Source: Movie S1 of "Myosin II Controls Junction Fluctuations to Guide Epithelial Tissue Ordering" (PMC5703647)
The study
The authors film the notum, the epithelium of the back of the thorax, in living Drosophila pupae. They follow the lengths of individual adherens junctions (the adhesive contacts between neighbouring cells) and the packing of the cells, and test what non-muscle Myosin II does in this tissue.

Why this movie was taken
It is part of the basic description of unperturbed tissue. It shows a region outside the midline in a wild-type (control) pupa, with no treatment. DE-cadherin-GFP, expressed at endogenous levels, marks the apical adherens junctions (shown in white), so cell outlines are visible. The genotype listed for these experiments also carries the pnr-GAL4 driver, with no UAS transgene. Single panel; confocal imaging, 1 µm slices spanning 5 µm, one frame every 30 s. The printed clock (h:min:s after puparium formation) runs from 12:00:00 to 13:29:30, a window chosen to precede the onset of cell division. Scale bar 10 µm.

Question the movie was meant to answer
How do the lengths of individual cell-cell junctions, and the arrangement of cells relative to their neighbours, behave over this period, if they change at all?

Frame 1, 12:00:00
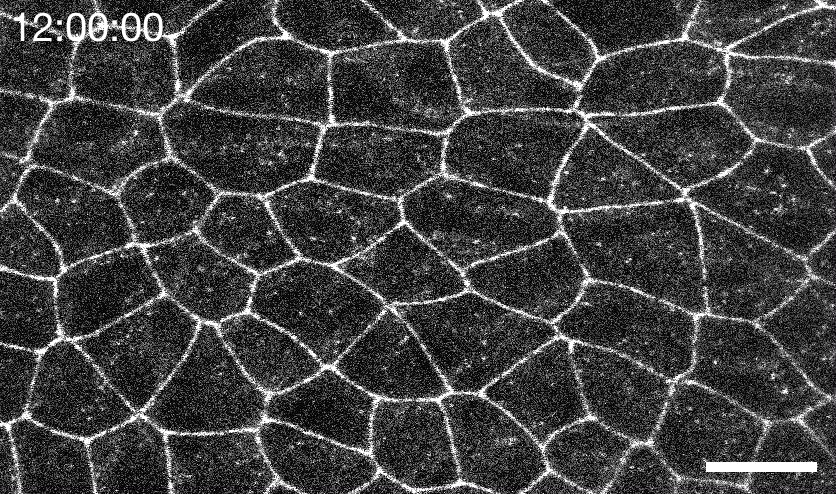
The notum here is a single-layered epithelium whose cells adhere through a belt of adherens junctions near their apical surface. DE-cadherin molecules on neighbouring cells bind each other and connect through catenins to cortical actin, so DE-cadherin-GFP traces every shared contact. Junction length reflects a balance: in epithelia generally, Myosin II pulling along the junctional cortex tends to shorten a contact, while pulsed contraction of the medial apical network, pulling by neighbours and cortical elasticity can shorten or stretch it. If a contact shrinks to nothing, four cells meet at a point, and a new contact may grow between the former non-neighbours (a T1 transition). The movie asks how far this happens without cell division.

At 12 h the sheet is continuous and no cell shows the rounding of mitosis, but its packing is irregular. Cells range from nearly triangular to many-sided, and contacts from about 10 µm down to under 2 µm. Several vertices look four-way or nearly so, including one among the small cells in the close-up, so neighbour exchange is geometrically within reach. One frame cannot say whether these sites are shrinking, growing or stable. Some junctions bow, hinting at unequal tension or pressure between neighbours. Faint DE-cadherin puncta inside the outlines are probably trafficking vesicles or small apical clusters.

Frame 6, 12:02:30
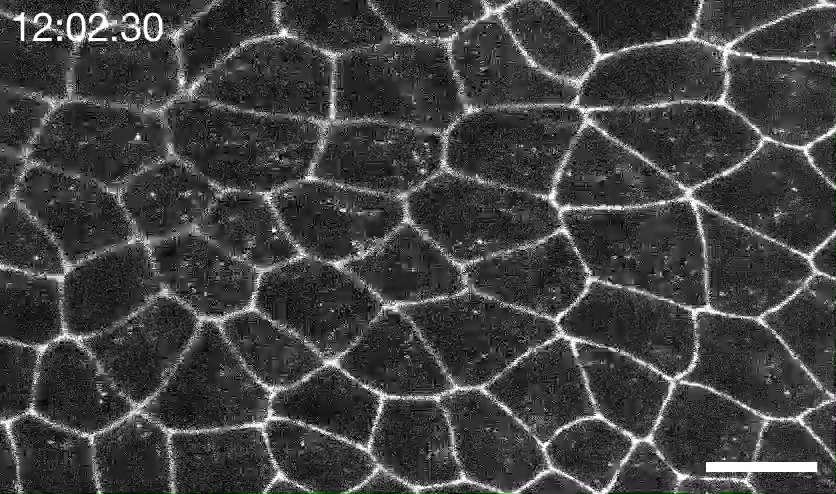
Over these two and a half minutes the cells keep their neighbours: the contacts I can follow all persist, and no T1 is completed. Most vertices shift by well under a micrometre, so any net lengthening or shortening is too small to separate from frame-to-frame wobble. Contacts of only about 2 µm, such as those between the elongated central cells, neither collapse nor clearly grow. The near-four-way vertices also endure, so being short does not by itself commit a junction to disappear. Probably tension from the abutting contacts and the cortex roughly balances Myosin II-driven shortening on this timescale, but force is not measured here, and slow drift would need longer to show.

The outlines soften first on one side, then on the other, which fits a focus shift across a tilted sheet rather than DE-cadherin loss. Puncta stand out where junctions blur, so many may lie outside the junctional plane, consistent with vesicles but not proof of trafficking.

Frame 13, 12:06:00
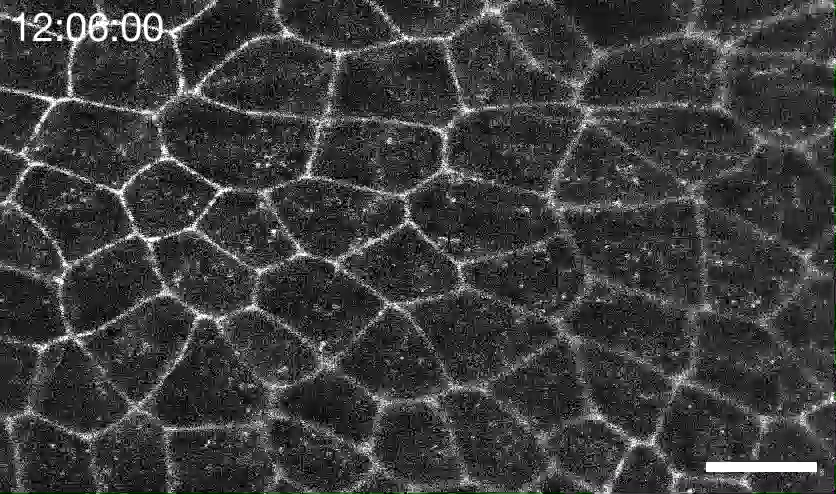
The cells keep their packing for another three and a half minutes: every contact I can follow persists, with no completed T1, no new junction and no mitotic rounding. Even the most vulnerable-looking contacts hold, including the micrometre-scale links between paired vertices around the small polygonal cell and near the larger cells beside it. Vertex shifts remain within frame-to-frame wobble, so Myosin II may be pulling on these junctions without producing net shortening, its pull probably offset by neighbours and cortical elasticity. Small reversible length changes would be hidden at this resolution.

The adherens junctions of the larger cells look faint and broad now, but the same contacts dimmed and recovered fully within about 30 s earlier in the interval. DE-cadherin turnover could hardly remove and restore whole belts across many cells that fast, which strengthens the focus-shift reading. The blur also makes any apparent straightening of bowed junctions there unreliable as a sign of changing tension.

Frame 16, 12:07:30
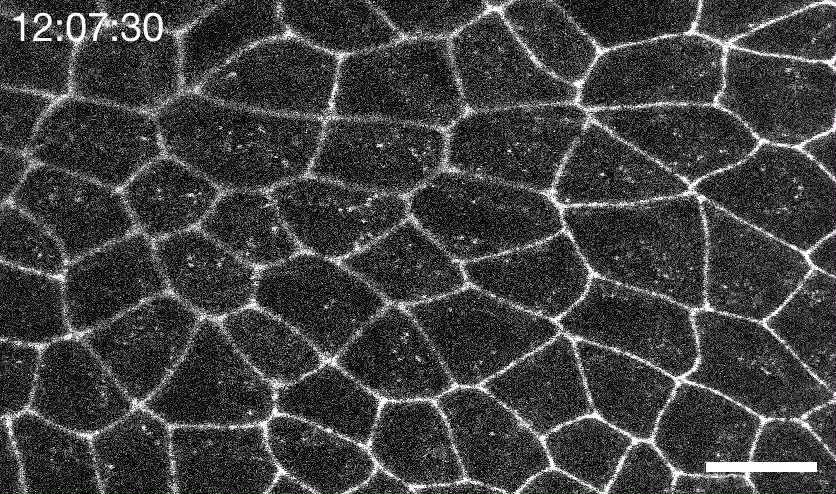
The cells again keep their neighbours: over these 90 seconds I can follow no contact to collapse, no new one and no mitotic rounding. The larger cells' adherens junctions are sharply resolved again, and their DE-cadherin belts are continuous. They sharpened within 30 s, softened, then sharpened again while the smaller cells' belts blurred, so focus, not DE-cadherin loss and reassembly, explains the change.

This clearer view shows several links of only 1-2 µm separating paired three-way vertices among the larger cells. They persist whenever they can be resolved, so neighbour exchange is close geometrically yet not completed. Myosin II-driven shortening is probably being resisted or offset there, though tension is not measured.

One contact between two larger cells still hooks sharply near its lower vertex, so the apparent straightening at 12:06 was indeed blur. Such curvature probably reflects a pressure difference between the two cells, or slack or uneven tension along their contact; its shape alone cannot distinguish these.

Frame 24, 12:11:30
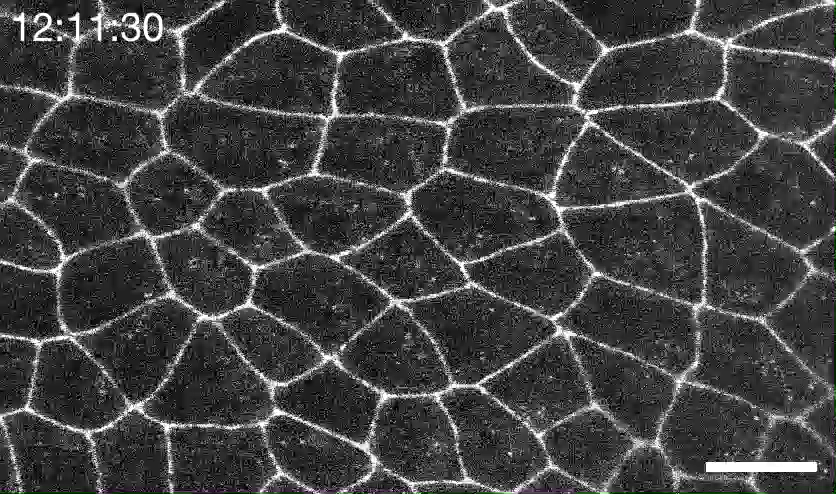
The cells still keep a stable packing over these four minutes: no new contact grows and no cell rounds for mitosis. Several micrometre-scale links do, however, shorten together. The paired three-way vertices at the top of the hooked contact, about 1.1 µm apart, draw steadily together to about 0.6 µm. A second link among the larger cells halves, from 1.3 to 0.6 µm. Among the lower-left cells, a link that was about 1.1 µm long at 12:04 has closed until four cells almost meet. The adherens junctions meeting at these sites stay sharp enough that focus alone probably does not explain it, but each change is close to the resolution limit.

This brings three groups of four cells almost to a point without exchanging neighbours. Myosin II along the short cortex could be pulling its ends together, or neighbours could be shifting them. The contact above the hooked one now bows more, favouring a local change in force balance, though not its source. Each pair of vertices may separate again along the same axis, making this a fluctuation, or on a new axis, completing a T1. The hook remains.

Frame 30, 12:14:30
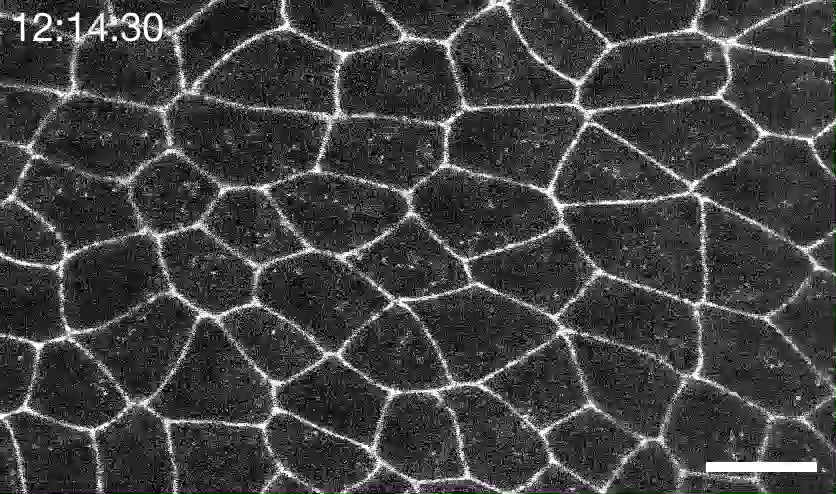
The cells keep their neighbours as far as I can resolve, but the hooked contact between two larger cells is straightening. Its lower vertex shifts by roughly half a micrometre to a micrometre, mostly in the last 90 seconds, until it lies more nearly beneath the contact and only a slight hook remains. This junction is sharp now, so blur, which misled at 12:06, is unlikely to be the cause. The ends have not moved apart, so the cells seem to have taken up excess junction length, not stretched it out. Myosin II-driven contraction along the contact could do this, as could neighbours pulling the lower vertex or a change in pressure difference.

At its upper end, four cells still almost meet, with no new contact on a different axis. The contact above has lost much of its bow, so the force change suspected at 12:11:30 looks at least partly reversible.

Elsewhere short links move in opposite directions. Four lower-left cells that met nearly at a point separate as the cell above and the cell below share a contact that opens from about 0.6 to 1.3 µm; at 12:00 they met too closely to show who touched whom. Among the larger cells, the link that had halved now shrinks below about 0.5 µm.

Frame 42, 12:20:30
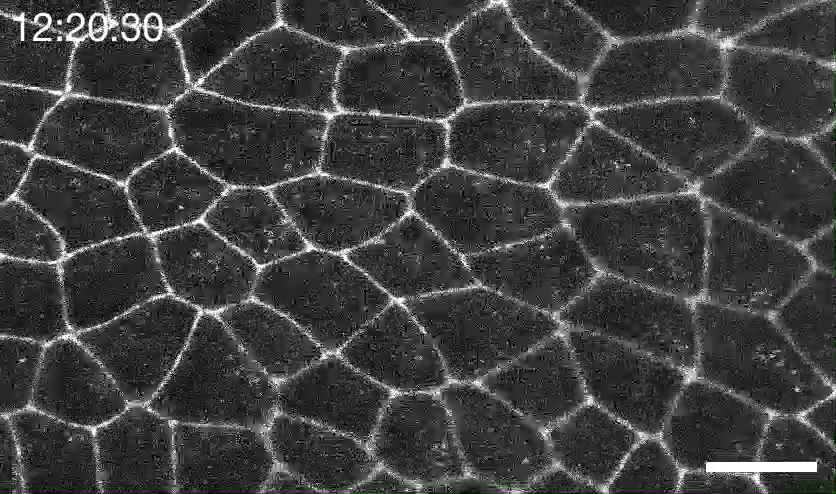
Over these six minutes individual contacts adjust in opposite directions and several links collapse to near-points, with no mitosis. The small polygonal cell changes from a rounded to a more angular outline as its adherens junctions straighten. Its upper-left contact lengthens by a little under 1 µm, while the link of about 1.4 µm at its lower-left corner shrinks to about half a micrometre, until four cells almost meet. These junctions are sharp, so blur is unlikely to explain the change. Straighter contacts suggest that line tension has gained on the pressure difference between cells, perhaps through Myosin II, though the neighbours could also have pulled.

At the upper left, two more links close: one disappears into a four-way point and the other, nearly 2 µm long at 12:00, is down to about 0.4 µm. Nearer the centre, by contrast, a contact between paired vertices grows from about 2.2 to 2.8 µm, so short junctions here lengthen as well as shrink.

Among the larger cells, the formerly hooked contact stays nearly straight, but the paired vertices at its lower end merge. Beside it, where a link has just vanished, a gap of about half a micrometre seems to open on a new axis. This would be a T1, but these junctions have softened and I am not sure of it.

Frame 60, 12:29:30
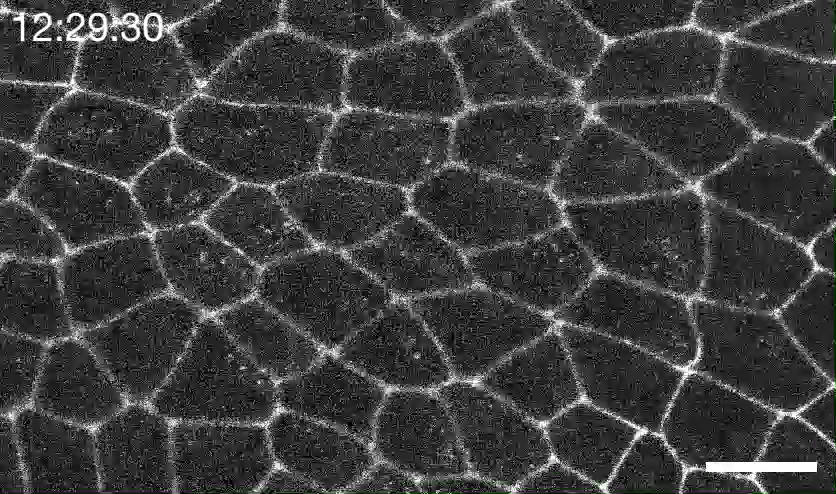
Neighbours begin to change at the upper left. One cell there gains contact with two former non-neighbours, at two of its corners. At each, the link between the other two cells had closed to a point by about 12:22; new contacts at right angles become visible from about 12:25 and are roughly 0.5-0.8 µm long by 12:29:30. These look like T1 transitions, although such short contacts are close to the resolution limit. No cell rounds for mitosis.

The contact between two larger cells that had straightened hooks sharply again at its lower vertex. The bend becomes clear from about 12:26:30 in a sharp region, so it is probably not blur. The straightening was therefore a reversible fluctuation, not a lasting uptake of junction length. Pressure differences, Myosin II pulses or pulling by neighbours could produce such swings. The vertices at its upper end seem to part again to about 1 µm along their old axis, though softer focus makes this less certain.

An oblique link between four large cells shortens gradually by about half a micrometre without collapsing, while the contact that opened among the lower-left cells lengthens from about 1.5 to 1.9 µm. At the small polygonal cell, four cells still almost meet. A collapsed junction can therefore exchange within minutes at one place and stall at another.

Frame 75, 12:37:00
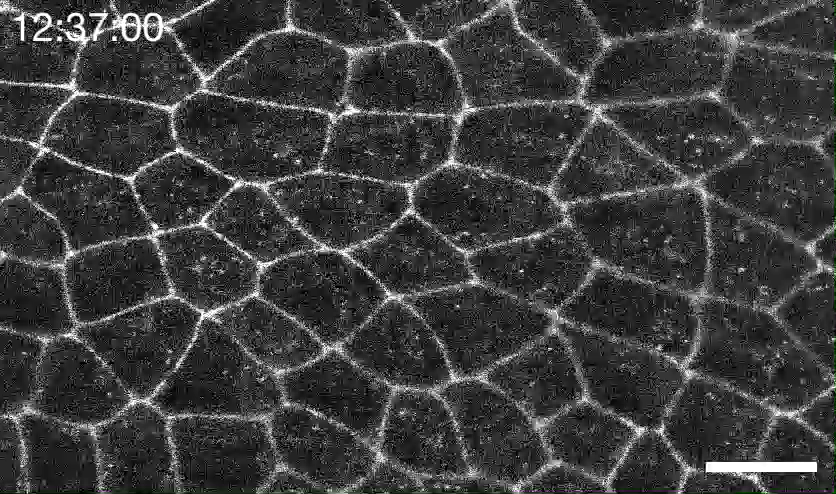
The cells exchange neighbours at several places while most contacts persist. Both new contacts of the upper-left cell lengthen, one to about 1 µm and the other to 0.7-0.9 µm, so these T1s have outlasted a brief flicker. Among the lower-left cells, where one link had closed by about 12:14, a contact of about 1 µm is now resolved on a new axis, bringing together two cells that did not touch before. At the lower end of the hooked contact, the merged vertices also start to part on a new axis, though softer focus there makes this less certain. No cell rounds for mitosis.

The nearby lower-left contact that had opened now shrinks from about 1.9 to 1.3 µm. Its adherens junctions become sharper meanwhile, so blur does not easily explain the approach. In the centre, a contact between paired vertices instead lengthens by about half a micrometre along its original axis. Exchange at some sites and simple length change at others suggest that Myosin II contraction and neighbour pulls vary locally, though neither is measured here.

The near-four-way corner of the small polygonal cell still persists. The hook looks gentler, but with these junctions defocused I would not infer a tension change.

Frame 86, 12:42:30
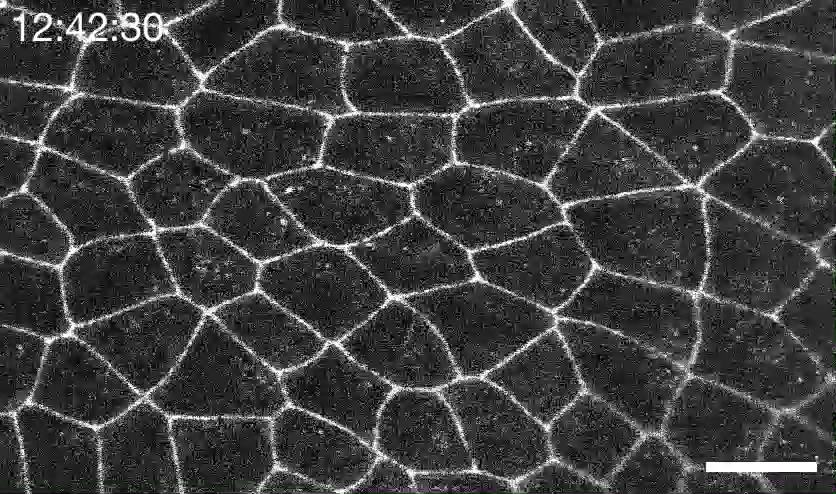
The sheet is sharply resolved by the end of this interval, and the cells can be seen to have exchanged neighbours at several sites. Near the lower and upper ends of one oblique contact among the larger cells, and where three larger cells crowd together, new contacts of roughly 1 µm stand on axes where only near-points existed before. A further link in the upper centre, still about 0.8 µm long at 12:33, has now closed, and a gap of about 0.4 µm is opening across it. Because these junctions are sharp, the new contacts are unlikely to be blur. No cell rounds for mitosis.

The lower-left contact that was shrinking at 12:37 vanishes by about 12:41:30, and four cells meet at what looks like a point, with no new contact yet resolved. Exchange and regrowth along the old axis both remain possible.

Elsewhere contacts only change length. One between four cells just below the central large cells falls from about 2.5 to 2.1 µm, while an oblique link in the upper centre grows from about 1.0 to 1.7 µm along its existing axis. Such opposite changes in one patch argue against uniform stretch or shrinkage and favour local imbalance, perhaps from Myosin II pulses or neighbour pulls.

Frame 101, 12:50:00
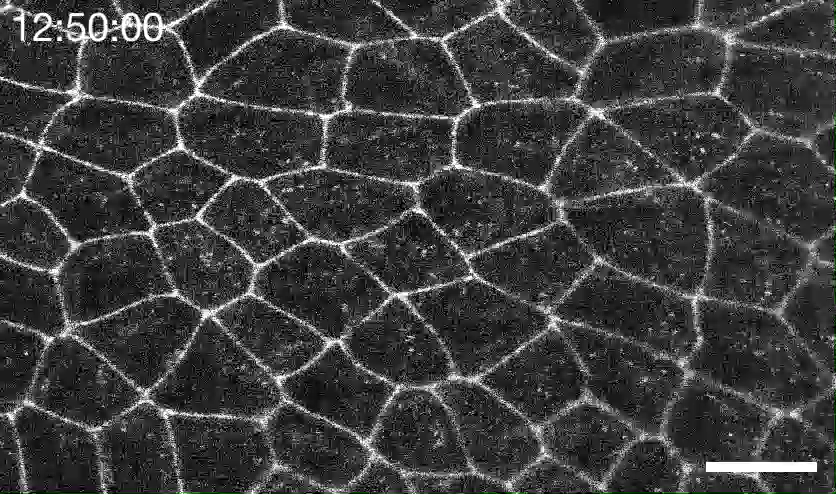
The four lower-left cells complete their exchange. The contact between the cell above and the cell below had collapsed by about 12:41:30; within some three to four minutes a new contact opens at right angles, joining the cells on either side, and is about 0.6 µm long by 12:50. This T1 ran through a contact that had earlier opened, grown to nearly 2 µm and shrunk again, so length fluctuation led into neighbour exchange here. No cell rounds for mitosis.

The lower-left corner of the small polygonal cell also begins to open on a new axis, reaching about 0.6 µm, after four cells had almost met there for more than 20 minutes. Near-four-way vertices can thus resolve quickly or stall. In other Drosophila tissues they can last 15-40 minutes (PMC11500814). The new contact at the foot of the hooked junction lengthens to about 1.2 µm.

Other contacts drift in opposite directions without exchange: a link just left of centre lengthens from about 2.4 to nearly 3 µm, while one farther toward the lower left shortens from about 3 to 2 µm. Both ends of each stay resolvable. Such local variation again suggests uneven Myosin II contraction and neighbour pull, not a tissue-wide strain.

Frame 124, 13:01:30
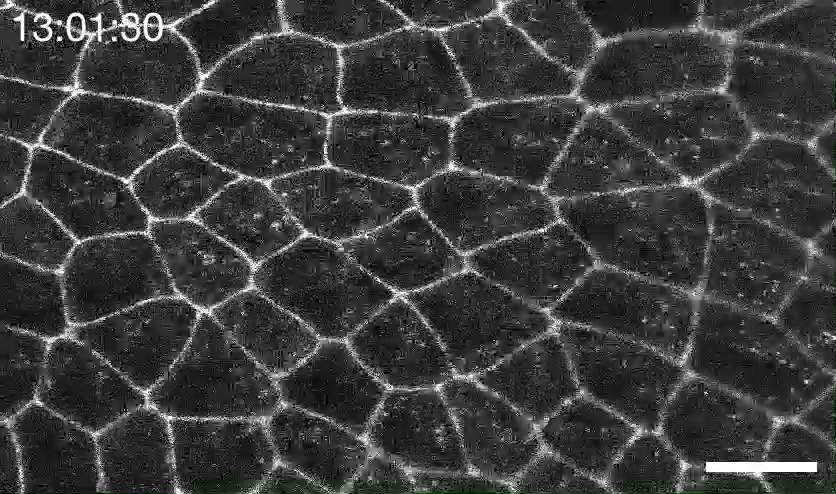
Several exchanged contacts now lengthen together. At the small polygonal cell, the new contact reaches about 1.2 µm; the one among the four lower-left cells grows from 0.6 to about 1.1 µm; and in the upper centre a third grows from about 0.5 to 1.2 µm. Their collapsed predecessors do not return, so these are lasting T1s over this period. One exchange at the upper left behaves differently: its new contact shrinks from about half a micrometre until four cells meet again at a point.

Below and left of centre, four cells that almost met move apart as the contact between the cell above and the cell below opens from about 0.9 to 2 µm, mostly between 12:51 and 12:56. These two cells already shared a contact of about 1 µm on the same axis between 12:20 and 12:37, so this is regrowth, not a T1. Growth of a short junction therefore need not mean that neighbours changed.

At the lower-left edge another contact lengthens from about 1.9 to 3 µm. Beside the reopened site, a dome-topped cell becomes more angular as its upper contact broadens and flattens. Its neighbours may be pulling its corners outward, or the pressure difference across that contact may have fallen. Myosin II could contribute throughout but is not measured, and no cell rounds for mitosis.

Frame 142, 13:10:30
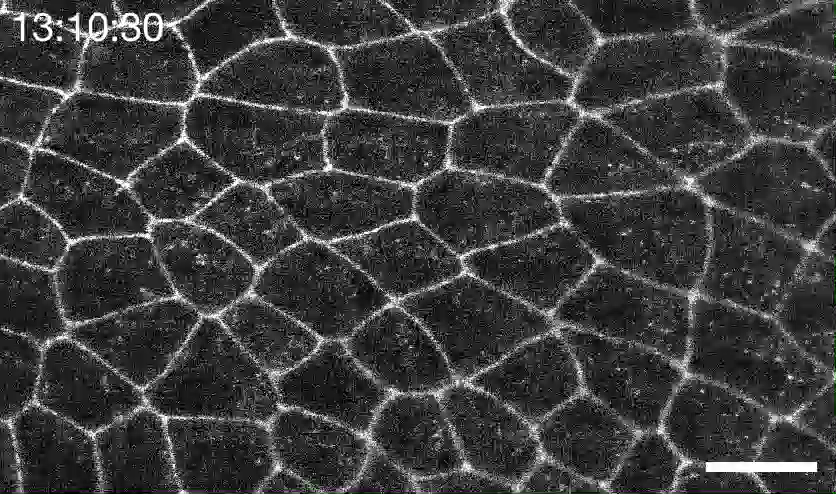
Two exchanges reverse over these nine minutes. At the upper left, where a new contact had closed to a point by about 13:01, the two original neighbours touch again and their old contact regrows to about 1.1 µm. Among the larger cells, a contact of about 1 µm formed in an earlier exchange also collapses by about 13:06; its former neighbours seem to rejoin over about half a micrometre, though those junctions are softer. Reversal of this kind has been described in other epithelia (PMC11500814). The exchanges at the small polygonal cell, the lower-left cells and the upper centre hold or lengthen, so similar sites differ in outcome. No cell rounds for mitosis.

Other contacts change length without exchange. A short oblique contact at the upper left shrinks from about 2.7 to 1.5 µm, while an upright contact between two broad cells grows along its axis from about 1.7 to 2.8 µm, mostly by 13:06. Both are sharp, so blur probably does not explain this. Local imbalance between Myosin II contraction and neighbour pull remains plausible, though neither is measured.

The contact that reopened by 13:01:30 stays at about 2 µm. Just above and to its left, a small cell's upper-right border bows outward more, with no obvious expansion of the cell. Higher relative pressure or lower line tension there could produce this.

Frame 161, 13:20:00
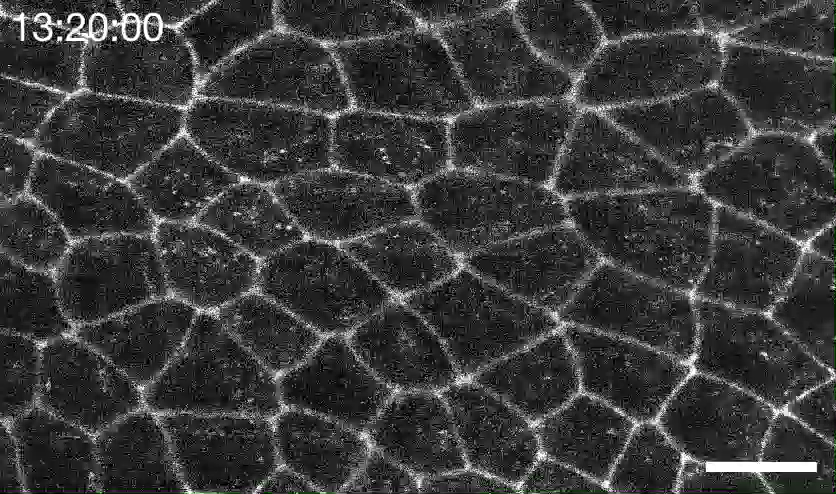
I resolve no further complete exchange in these nine and a half minutes and no mitotic rounding, and the lasting exchanges hold: the new contact at the small polygonal cell stays near 1.3 µm and that among the four lower-left cells lengthens to about 1.7 µm. The contact restored at the upper left regrows to about 1.4 µm. A contact just below the central large cells, over 2 µm long until 12:50, now lies well under 1 µm, so four more cells are close to meeting.

Force balance also appears to shift among the larger cells. Toward the lower right, a cell that stayed domed until about 13:18:30 becomes angular by the end, as its upper-right and upper-left contacts straighten together. Two neighbouring sides straightening at once suggests a change in that whole cell, either higher line tension or a lower pressure difference, though pulling by neighbours on its corners remains possible. Its junctions are at least as sharp as before, so blur probably does not explain this. A longer contact nearby shortens from about 7.4 to 6.7 µm, so fluctuation is not confined to short junctions, though softer focus makes the amount uncertain.

Among the smaller cells, the border that bowed outward at 13:10:30 looks straighter, suggesting another reversible shape change, although its outline has softened.

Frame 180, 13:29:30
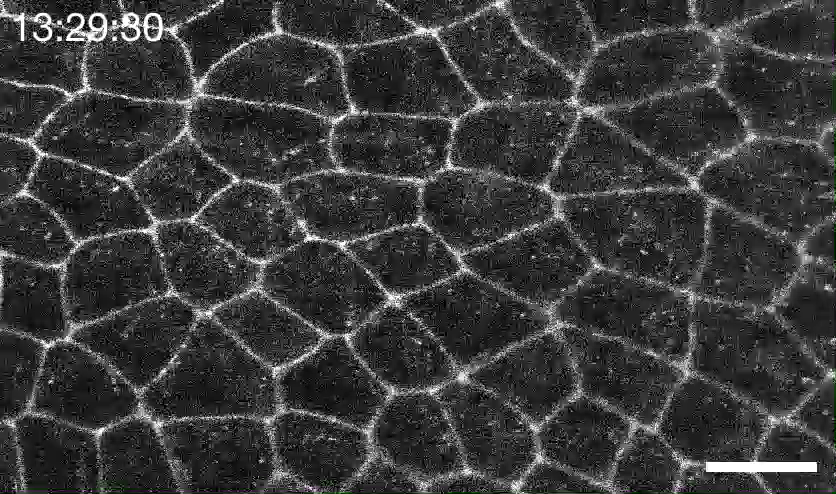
The cells keep remodelling contacts to the end, with no mitotic rounding. Just below the central large cells, a contact that had been shortening since about 12:50 closes at about 13:23:30, and four cells still meet there at what looks like a point six minutes later, with no contact yet opened on a new axis. Below the small polygonal cells at lower left, another contact shortens gradually, from about 1.5 to 0.7 µm, rather than collapsing at once. Just to the right and below, an upright contact fluctuates near 3 µm and ends at about 3.6 µm, while the short top edge of a cell above lengthens from about 2.6 to 3.6 µm. The new contact among the four lower-left cells reaches about 2 µm.

Over the 90 minutes, most neighbour pairs persist, but the packing is not fixed. Some six T1s last to the end, at least two others open and reverse, and many contacts simply lengthen and shorten. All this happens without cell division, so junction fluctuations alone can carry cells through exchange. Local imbalance between Myosin II contraction and neighbour pull could account for this, but neither is measured, and whether Myosin II drives or restrains exchange would need perturbation to decide.

